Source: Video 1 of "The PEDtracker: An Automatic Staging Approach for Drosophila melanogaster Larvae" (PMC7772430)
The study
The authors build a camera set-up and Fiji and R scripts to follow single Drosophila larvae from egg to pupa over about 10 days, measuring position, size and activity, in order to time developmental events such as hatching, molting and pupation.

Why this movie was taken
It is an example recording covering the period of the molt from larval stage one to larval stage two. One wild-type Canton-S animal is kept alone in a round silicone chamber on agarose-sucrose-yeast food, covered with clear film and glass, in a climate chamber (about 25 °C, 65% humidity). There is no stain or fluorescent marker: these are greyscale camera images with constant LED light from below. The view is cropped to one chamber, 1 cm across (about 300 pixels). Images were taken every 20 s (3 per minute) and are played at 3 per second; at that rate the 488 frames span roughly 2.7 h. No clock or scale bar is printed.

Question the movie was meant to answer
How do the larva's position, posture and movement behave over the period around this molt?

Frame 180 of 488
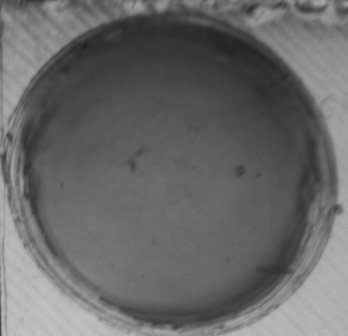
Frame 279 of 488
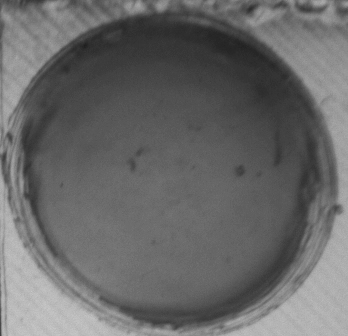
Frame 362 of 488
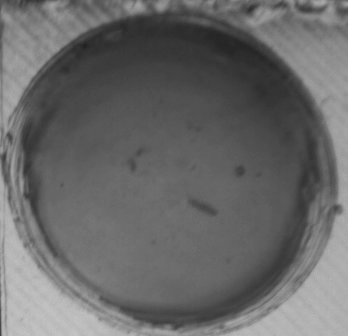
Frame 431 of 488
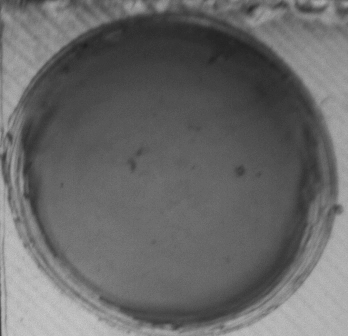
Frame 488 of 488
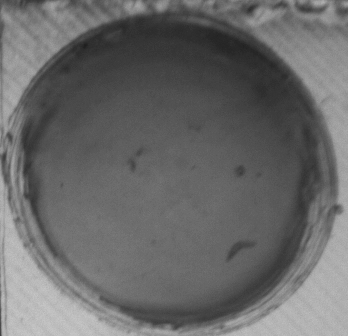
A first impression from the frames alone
A small residue appears where the larva struggled after its halt and stays to the end. The frame-by-frame notes record a faint new mark, a few tenths of a millimetre across, once the larva turns vigorously and leaves. It is too faint for me to confirm in the reduced contact sheets. Shed cuticle, tracheal linings and mouth hooks would be left at such a place after ecdysis. If that is what it is, the mark dates and locates the molt from low-magnification, label-free images, independently of activity. Feces or disturbed food remain possible.

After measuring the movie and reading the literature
Larva leaves a lasting speck as it moults
Minutes after its last long rest at each of two moults (probably one animal), a fly larva left a dark speck at its tail end that stayed on the food to the end of the movie; it is most likely the cast skin, but nobody recovered it.

A moulting larva must leave its old skin somewhere. The first reader suspected that a faint mark left after the larva's last halt was that skin. The decisive test, recovering the mark and finding mouth hooks, cannot be done from a movie.

The mark itself is real. A patch at (287,135), about 0.45 by 0.24 mm, steps from -2.2 to -5.7 grey levels with a spread near 0.2 and is still there at the last frame, though weaker (-4.5). The camera does not drift. The larva lies still in frames 268-299, then twists. The place is clear in 307-311; a very faint smear trails the rear end in 313-314; the rear covers the spot in 315-317; the mark is exposed from 318. So it is laid 4-6 minutes after the rest, about 0.35 mm beside the resting body and not where the resting tail lay.

Is it the only one? In Video 1 nearly so: a blind scan finds three new dark sites in the inner chamber, this one and two smaller feeding specks with bright partners. Other halts left nothing, but they come from only two places.

Video 2, the next moult in the same chamber, repeats the event. After a long quiet spell, a thin dark thread is seen straight behind the rear end in frames 335-341, with a second piece beside it by 343. The branched object left behind has about four times the integrated contrast of the next new mark and persists. But this movie also gives the main evidence against specificity: about 19 sites carry new dark specks, mostly from feeding, and two dark specks of 20 and 31 px lie where the larva first rested, before the moult. Only size, contrast and the view of it trailing the tail set the moult mark (187 px) apart.

The best reading is a cast skin (about 78%). Breaking through the old cuticle by forward escape is the established end of larval ecdysis, and position at the rear, branching form and 2 of 2 moults fit. Feces and disturbed food are not excluded, least of all for the fainter Video 1 mark. Both moults probably come from one animal.

The source paper times the moult from inactivity and length and never mentions a residue; its Figs 3 and 6 show unlabelled food marks. Eight narrow searches found no report of dating fly moults by such marks. That larvae shed skins is textbook; what remains is that the skin can probably be seen here and timed to within about two minutes in Video 1. Recovered marks and full ten-day recordings of several animals would settle it.

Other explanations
1. Feces or gut discharge, about 13%. For: left at the rear; Video 2 has small isolated dark specks at its first rest site (31 and 20 px), which could be feces. Against: the moult object in Video 2 is much larger, branched and thread-like.
2. Food torn or piled by the struggle, about 8%. For: feeding makes lasting specks in both movies (2 sites in Video 1, most of about 19 in Video 2). Against: in Video 1 the feeding specks have bright partners and this mark has none; in Video 2 the thread trails the rear end, not the mouth.
3. Wall shadow or meniscus change, about 1%. Such changes occur nearby (x 294-305), but this mark appears under the rear end within 6 frames and the camera is still.
4. Processing ghost, under 1%: it is visible in plain averages.

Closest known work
Nearest opened: PMC2942807 (passages) says that at the end of ecdysis the third-instar larva breaks through the old cuticle by forward escape. Same event; it leaves no doubt that a skin is shed. It does not show the skin on food in a low-magnification movie.
PMC7772430 (opened): same movies; moult timed from inactivity; residue not mentioned.
PMC5572281 (opened, passages; Bactrocera): failed ecdysis with partly shed cuticle and double mouth hooks, by close-up imaging.
PMC6546216 (search summary only, not opened): exuviae and frass as DNA sources, not timing.
What is left as new: only that a mark, probably the skin, is visible in these two movies and can be timed. Eight searches (15, 16, 27-30, 36, 37) found no report of dating fly larval moults this way; the search covers open-access titles and abstracts only. Classic work recovering shed mouth hooks is recalled, not tested.

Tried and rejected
Dark-only appearance as a signature of a moult mark: works in Video 1 (1 of 3 sites, the moult) but fails in Video 2, where several feeding or rest-site specks are also dark-only.
Halt control in Video 2: first attempt confounded; with clean windows and the moult mark excluded it left 51 dark px in two specks (20 and 31 px) and no bright px at the first rest site, which counts against uniqueness.
Left-wall patch near (36,179): begins at about frame 103-106 with no larva there until 109-112; optical or meniscus change. Right-wall change at frame 412: same class.
Video 1 mark sought in Video 2: not testable, a dark wall band covers the place.
Body area across the moult: confounded by depth and burrowing.

